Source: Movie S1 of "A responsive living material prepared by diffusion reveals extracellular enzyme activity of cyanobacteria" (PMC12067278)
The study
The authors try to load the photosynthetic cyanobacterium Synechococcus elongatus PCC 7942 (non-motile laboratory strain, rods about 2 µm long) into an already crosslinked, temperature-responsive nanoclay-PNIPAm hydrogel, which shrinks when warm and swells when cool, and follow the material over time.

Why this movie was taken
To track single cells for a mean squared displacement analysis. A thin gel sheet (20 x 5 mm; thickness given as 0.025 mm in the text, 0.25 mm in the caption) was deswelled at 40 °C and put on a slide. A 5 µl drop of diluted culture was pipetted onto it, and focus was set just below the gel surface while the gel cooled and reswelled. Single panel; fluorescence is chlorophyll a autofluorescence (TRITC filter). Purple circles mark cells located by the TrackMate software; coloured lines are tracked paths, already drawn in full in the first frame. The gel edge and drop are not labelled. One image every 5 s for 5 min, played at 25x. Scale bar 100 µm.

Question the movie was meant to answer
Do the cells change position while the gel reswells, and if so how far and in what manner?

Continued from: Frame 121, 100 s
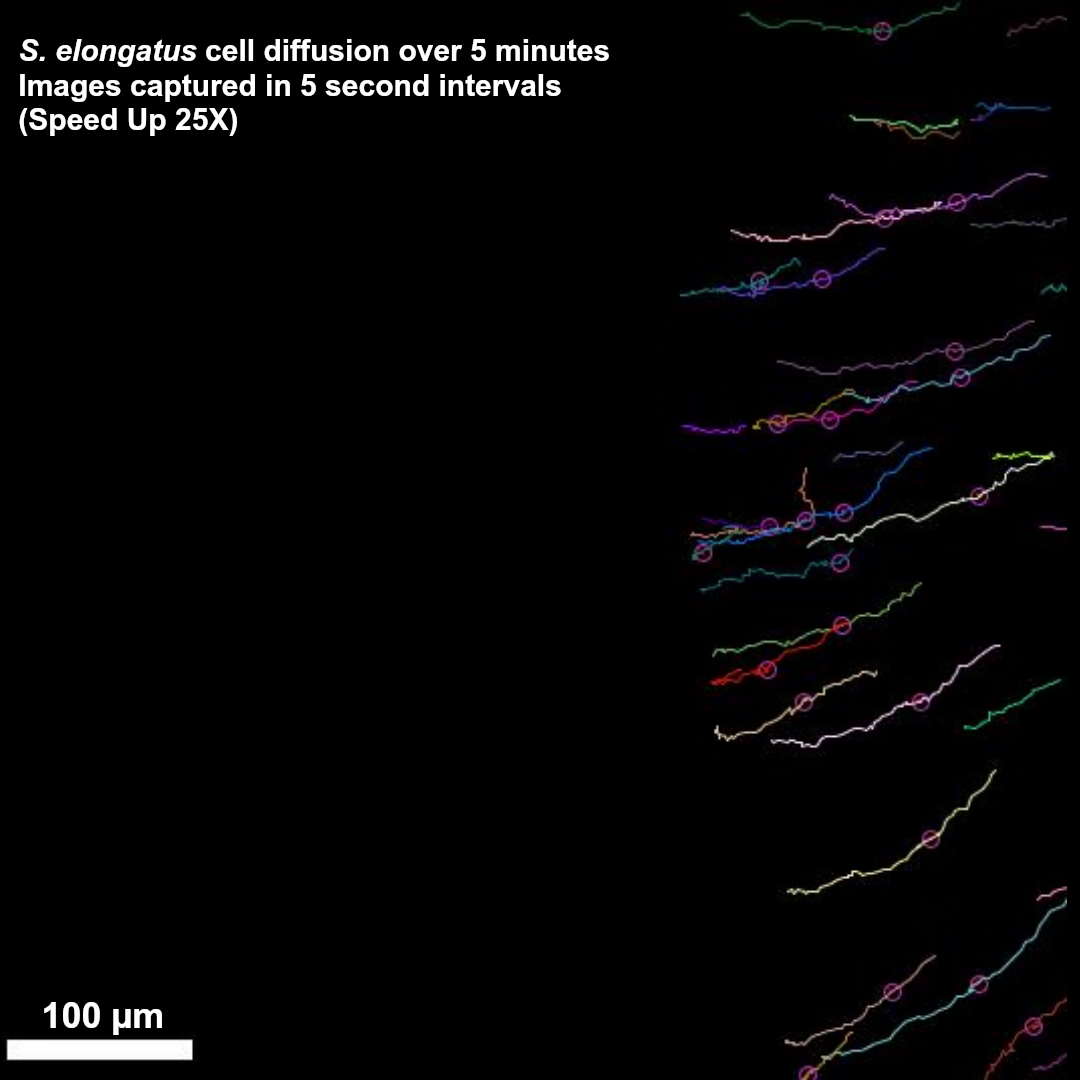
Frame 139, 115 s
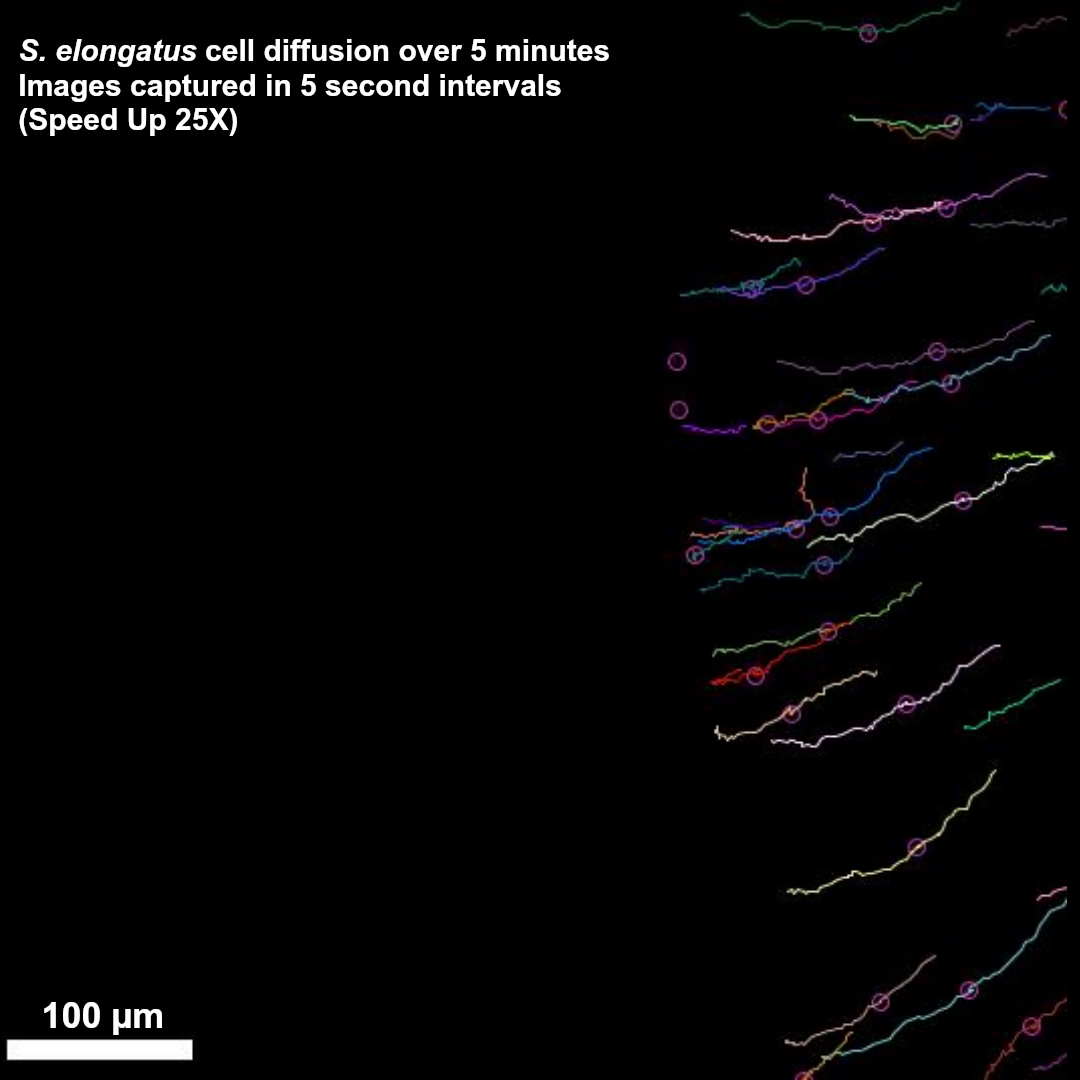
The main drift is sustained. Most tracked cells advance about 5–9 µm in 15 s (0.3–0.6 µm/s), on headings shared with their neighbours, so the driving force has lasted nearly two minutes. Near the border, several still cover only about 5 µm. One cell deep in the populated zone moves just 1 µm or so, and Brownian steps or a brief pause could explain that.

The retreating cell moves back about 4 µm more by 105 s, reaching roughly 40 µm in 70 s, and is then no longer detected as it nears a forward-moving cell. The two may have merged into one detection, or it may have left focus.

Two unmoving detections without paths again appear together at the outermost edge, within about 2 µm of where the earlier pair was lost. Their return to the same places suggests fixed objects hovering at the limit of detection, more than new arrivals; whether they are trapped cells or debris is open. A cell newly detected within the populated zone could be supplied from another depth; gel penetration remains unshown.

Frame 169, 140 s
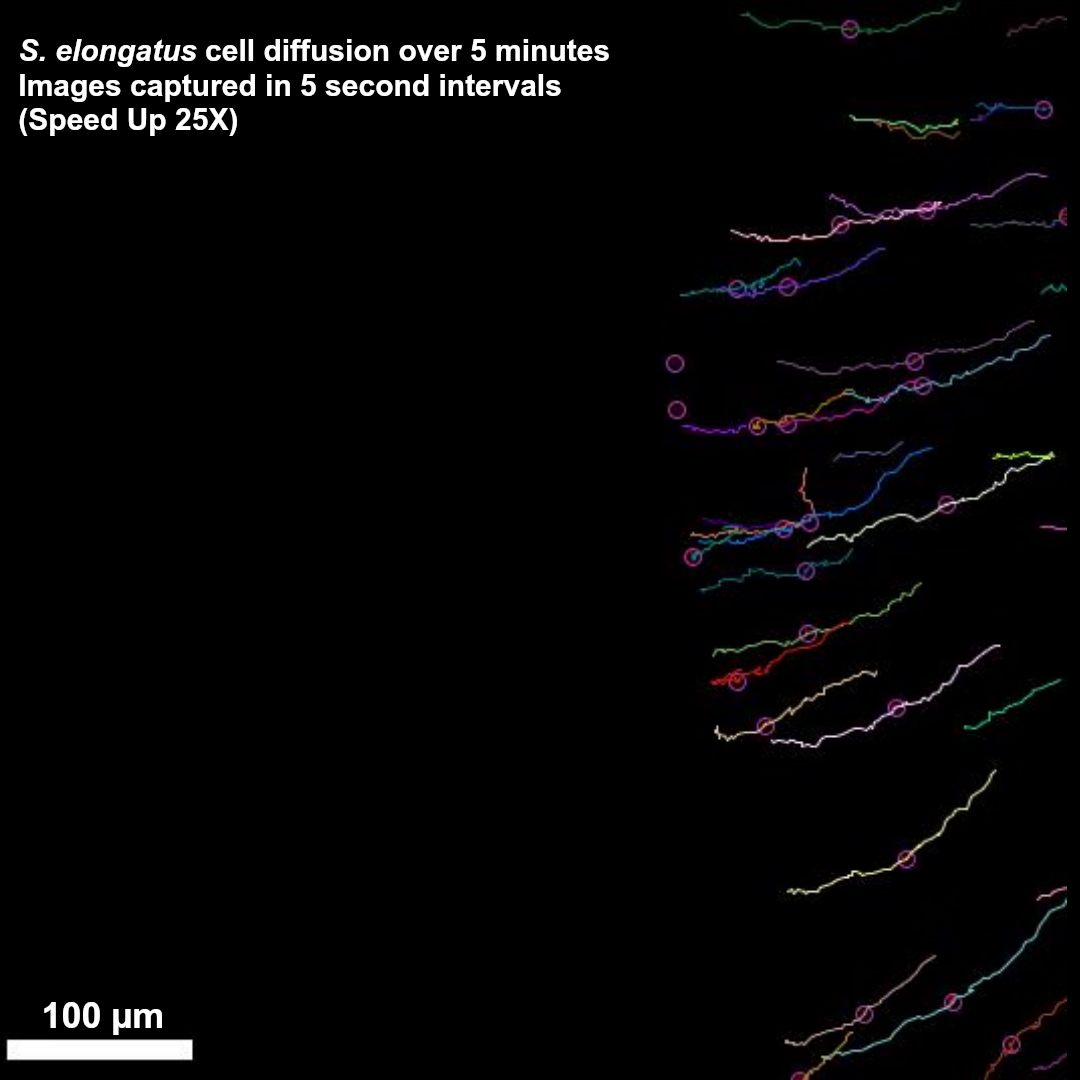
A cell arriving with the flow comes to rest at the border. It is the forward-moving neighbour of the cell that retreated: after drifting about 30 µm outward between 25 and 105 s, it shifts only 1–2 µm in these 25 s, where free diffusion would give about 6 µm. It was followed continuously, and no object was detected at its resting place beforehand, so it is the best case so far for a drifting cell being stopped. Adhesion or lodging in the gel would do this; the frames do not tell which.

The pathless pair farther out also stays in view and moves only about 1–2 µm, so these are probably held cells, although static fluorescent debris is not excluded. If they are fixed to the gel, the network here hardly moves, favouring liquid as the carrier of the drifting cells. In a single image at 120 s, fixed and drifting cells alike jump about 3.5 µm back and then return, which is a jolt of the whole sample or stage, not flow.

The main drift persists: most cells advance about 6–17 µm (0.25–0.7 µm/s) on headings shared with their neighbours, so the driving force is still active after two minutes. Another cell appears at the populated side, consistent with continued supply.

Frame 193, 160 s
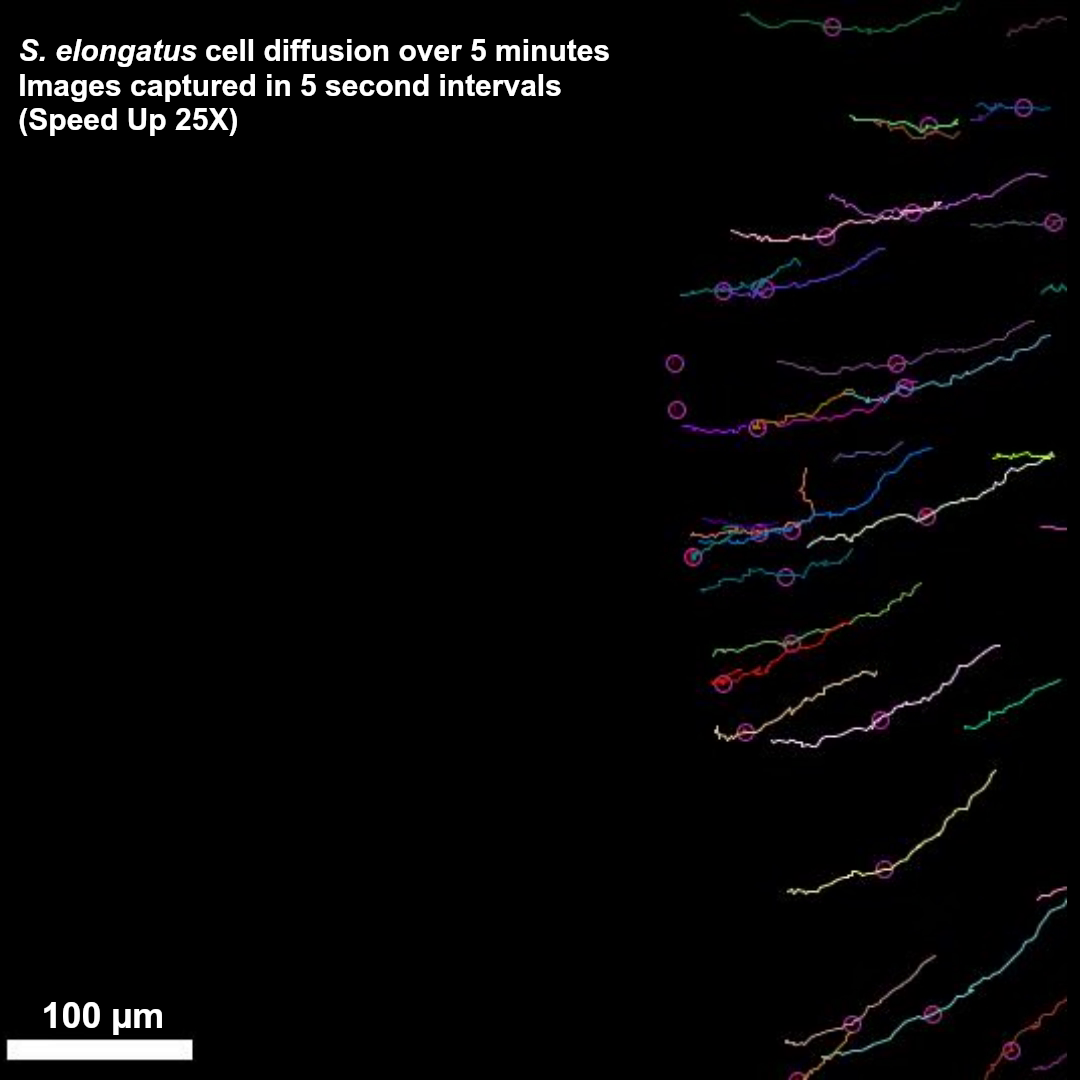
The drift continues through a third minute: most cells advance about 8-13 µm in 20 s (0.4-0.65 µm/s) alongside their neighbours, so whatever drives the transport shows no sign of fading.

A second tracked cell now stops near the border. After drifting more than 50 µm it reaches the knotted end of its path and shifts about 1 µm, whereas free diffusion would give about 5 µm. It was followed in every image on its way in and no object was detected at that place before, so a drifting path wrongly joined to a fixed object is unlikely. It is an arrest candidate, either stuck to or lodged in the gel or a surface. A cell drifting close behind approaches to within about 10 µm, then is no longer detected separately.

The first cell to stop stays put while cells some tens of micrometres behind it keep moving, favouring flow past fixed objects. The pathless pair drops out for some 10 s and returns in the same places; faint, fixed cells or debris near the detection limit fit better than new arrivals.

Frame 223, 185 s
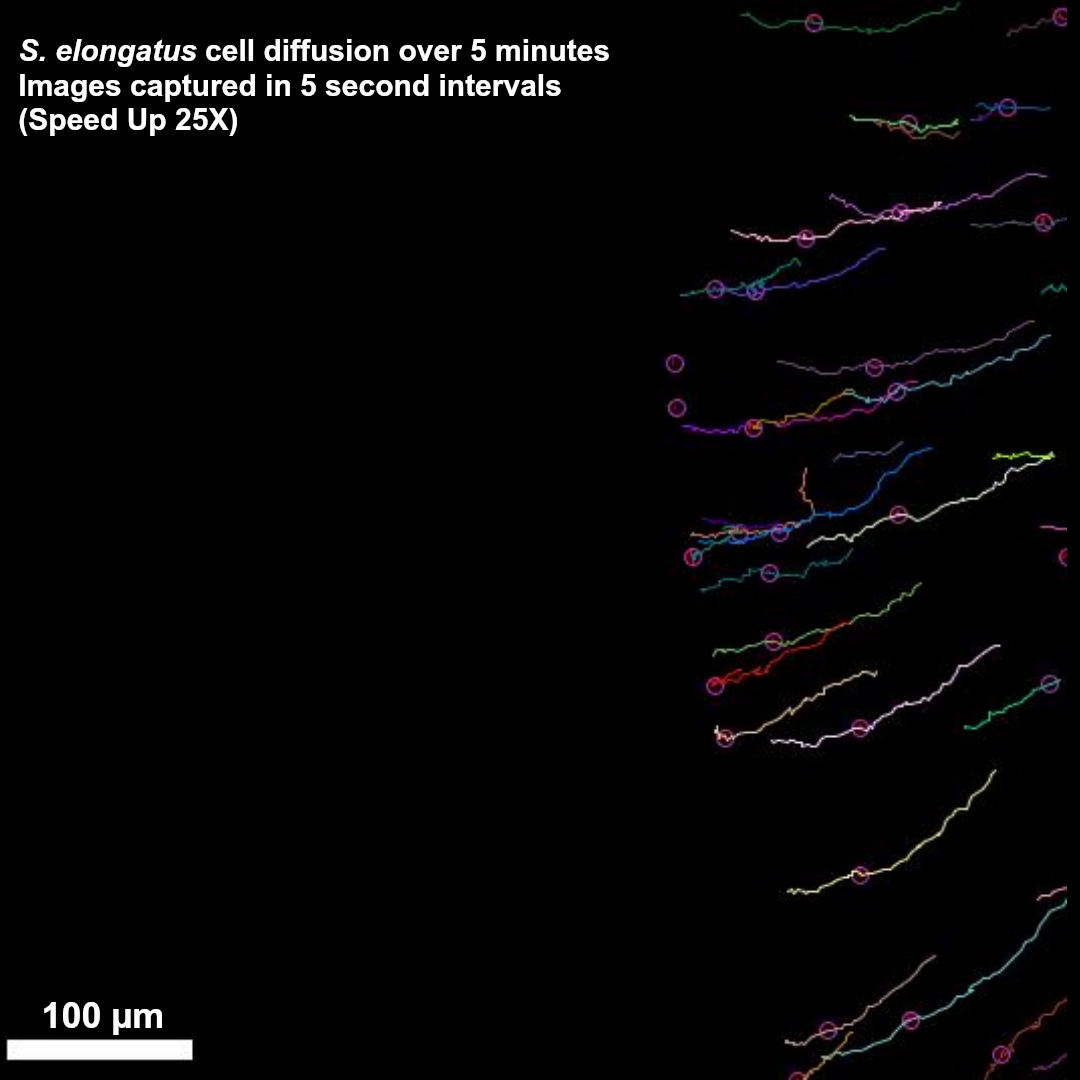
The flow still carries the cells toward the empty region, but it weakens with proximity to the border. Cells deeper in the populated zone commonly advance about 10-16 µm in 25 s (0.4-0.65 µm/s), while several near the border cover only 2-7 µm. Because liquid cannot pile up, this slowing suggests that the flow spreads, turns out of the focal plane (as a return current would) or seeps into the gel; the frames do not separate these.

The arrest candidate stays within about 2-3 µm of its place, below the 6 µm or so expected from free diffusion, so it is probably held or hindered. A second border cell advances about 4 µm, then barely shifts for the last 10 s, too briefly to call it stuck. The outermost tracked cell and the pathless pair remain fixed, still favouring liquid flow past stationary objects. Three cells appear at the populated edge, so supply continues. Polymer entry remains unshown.

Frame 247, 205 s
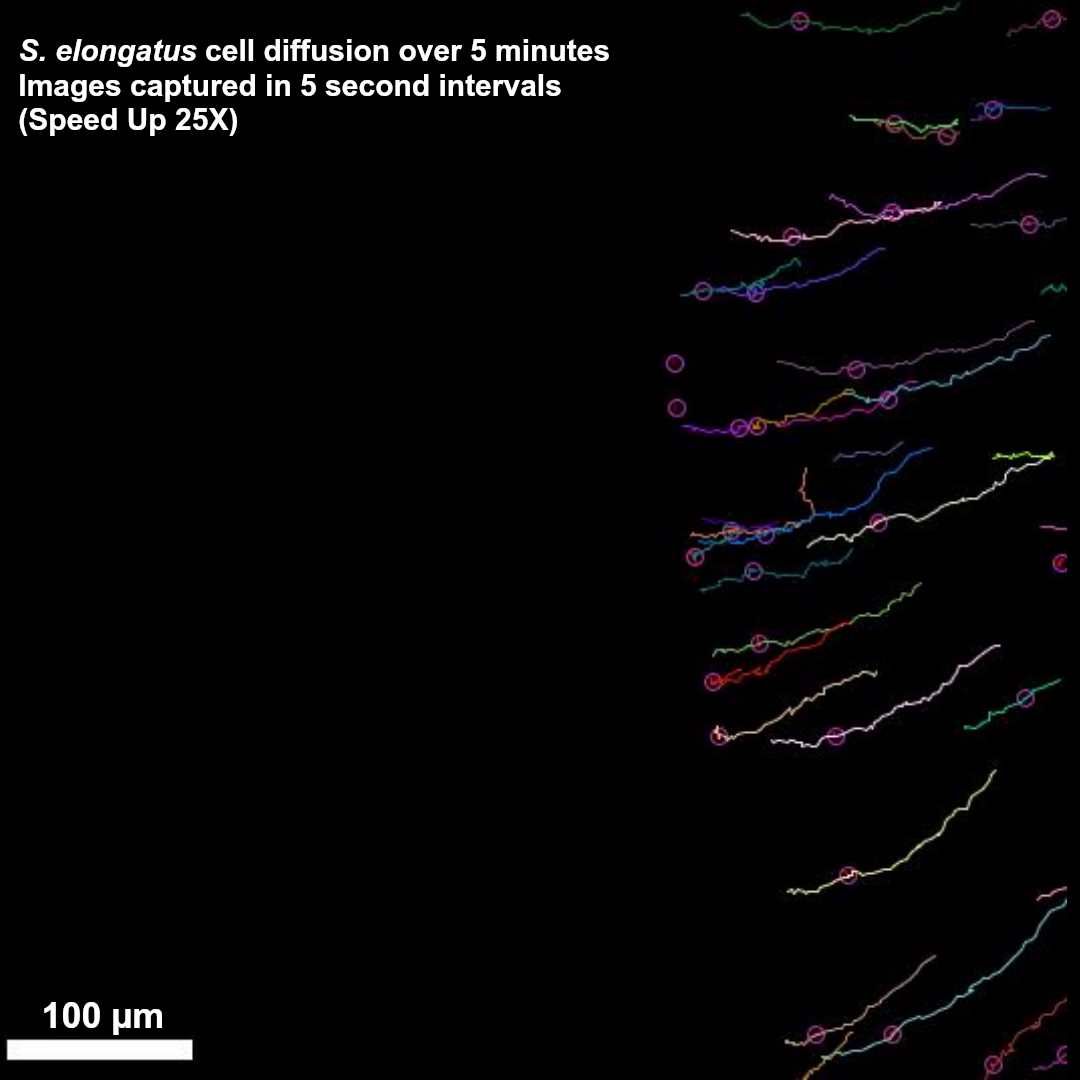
The main flow still carries most cells 6-13 µm in 20 s (0.3-0.65 µm/s), again slower near the border, so its driving force has outlasted three minutes.

The clearest new evidence comes from the arrest candidate, which stays within about 2 µm. From 195 s a second cell is detected on its outer side, about 3 µm ahead of it, and pulls away to nearly 10 µm by 205 s. This is probably the cell lost from separate detection while approaching from behind near 160 s: the two signals may have merged as it passed, perhaps at another depth. A cell passing a held neighbour fits liquid flow better than swelling gel carrying both.

Another border cell, at the end of a long drift path, shifts only about 1 µm, and two more move less than about 3 µm, below the 5 µm or so expected from free diffusion. Cells may be slowing or lodging along the border, but a slack current could contribute, and penetration into the polymer remains unshown.

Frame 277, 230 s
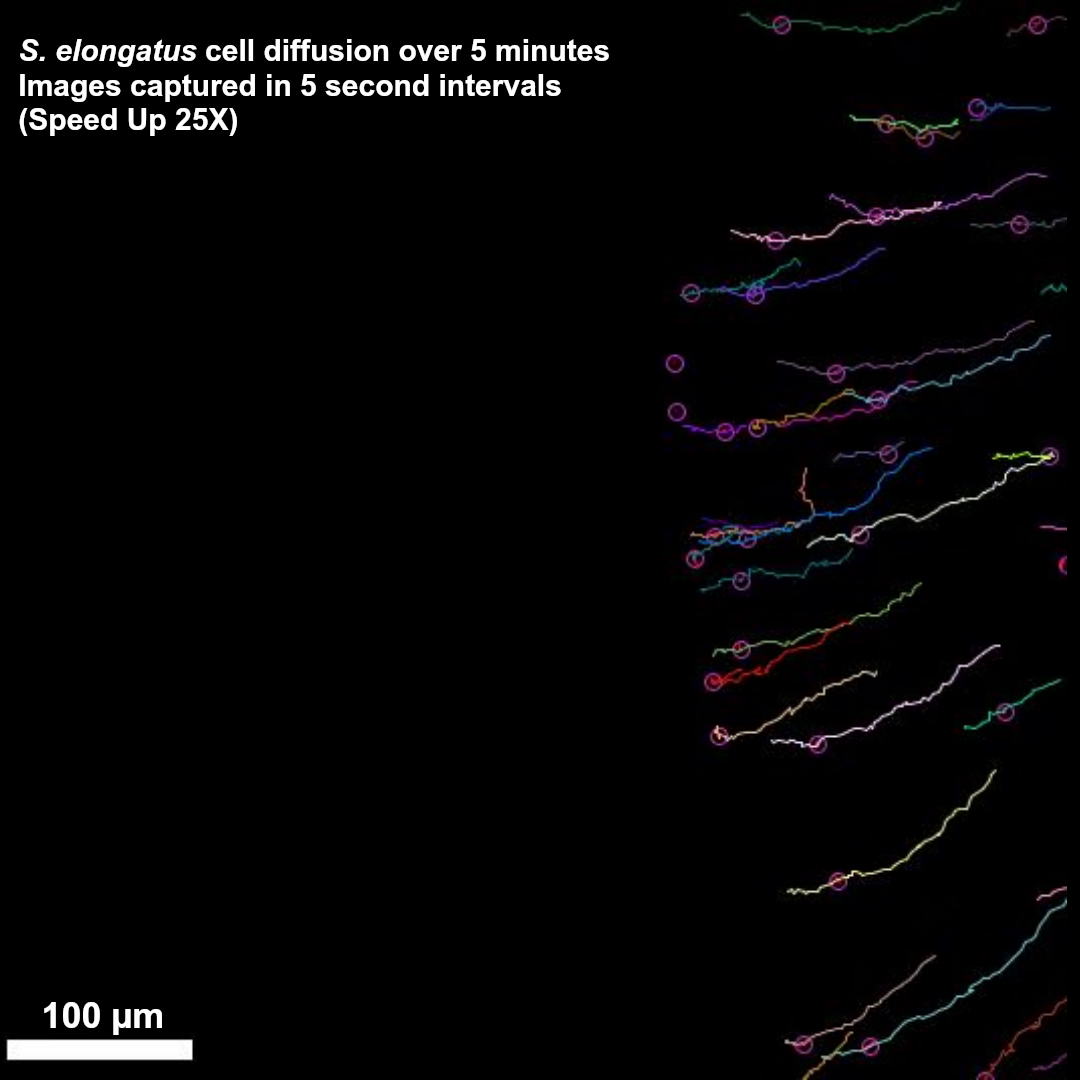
The cells now separate more clearly into two behaviours: most are carried by the flow, while a few near the border appear held. Drifting cells advance mainly 6-13 µm in 25 s (0.25-0.5 µm/s), so transport persists. At least five tracked cells along the border, including the arrest candidate, shift only about 1 µm or less, against the 6 µm or so expected from free diffusion.

A slack current, which I offered for the stalled cells, now fits poorly: neighbours only 15-25 µm away advance 8-10 µm, and the cell that passed the arrest candidate keeps pulling away, now about 17 µm ahead. Adhesion to a surface or lodging in the gel is likelier. Several held cells end long drift paths along which they were followed without interruption, so they arrived with the flow.

A cell newly detected in the populated zone drifts about 10 µm in 15 s, consistent with entering focus within moving liquid. The movie still does not show polymer penetration.

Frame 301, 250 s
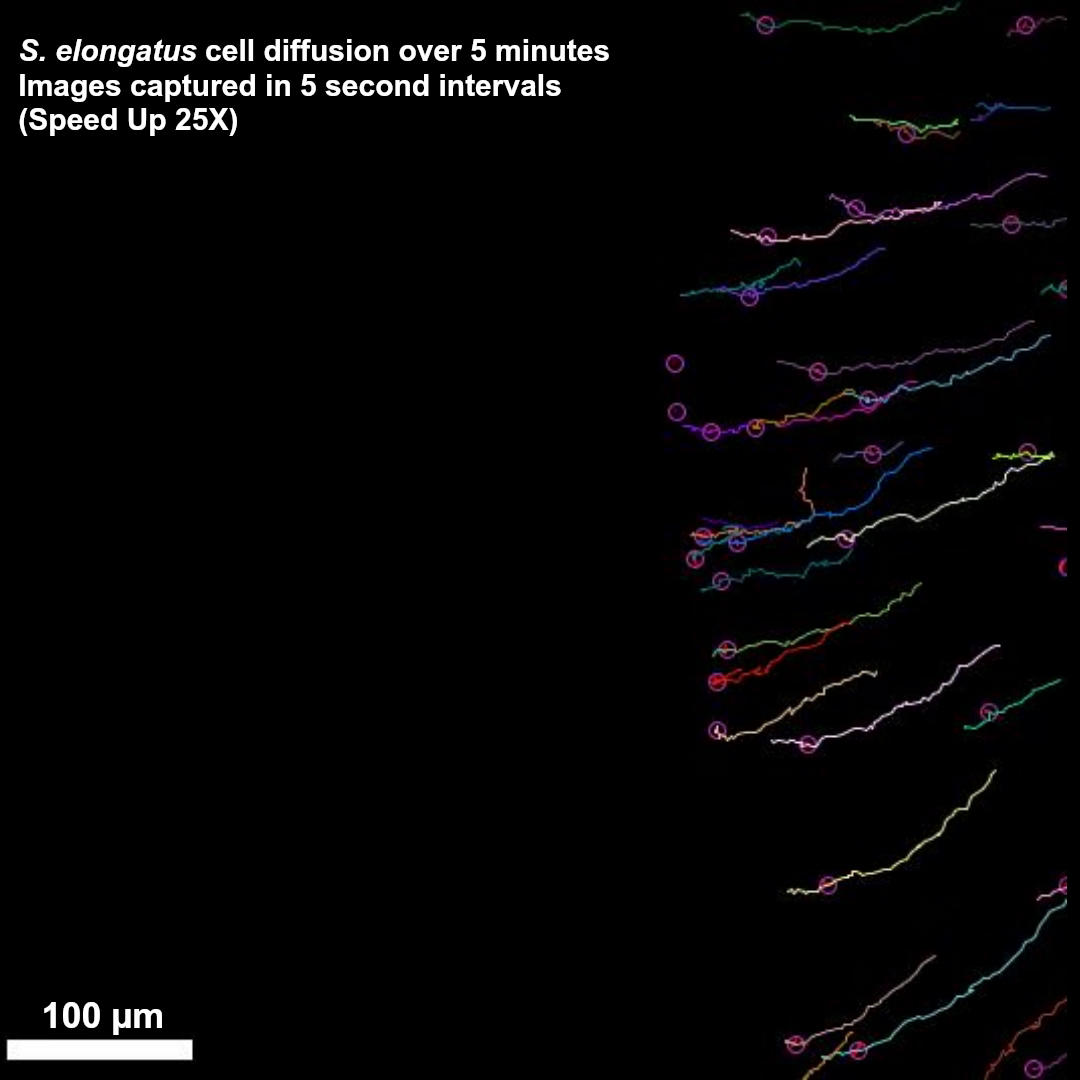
Flow still carries the unheld cells past those that appear held, so the driving force has lasted beyond four minutes. Most drifting cells advance 4-12 µm in 20 s (0.2-0.6 µm/s). Their heading has changed, however. In the first minute cells away from the border combined about 0.4 µm/s toward the empty region with 0.25 µm/s along the border; the first component is nearly kept, while the second is now close to zero. Fixed objects do not shift, so the sample has not moved; the flow itself has turned, perhaps as the drop or the swelling gel changed shape.

The arrest candidate shifts about 1 µm, while the cell that passed it gains another 7 µm or so and is now about 24 µm ahead, which strengthens the case that the first is held and the second rides in liquid. The other held cells are not equally fixed. One at the outer border does not measurably move, but three wander about 2-3 µm: one along the border, one back against the drift, one forward. That is still below the 5 µm or so expected from free diffusion, so loose attachment or confinement in a pocket seems likelier than rigid embedding.

One of the outermost tracked cells advances about 6 µm, then is no longer detected at the end of its path. It may have left focus, perhaps downward or into a return current; entry into the polymer remains unshown.

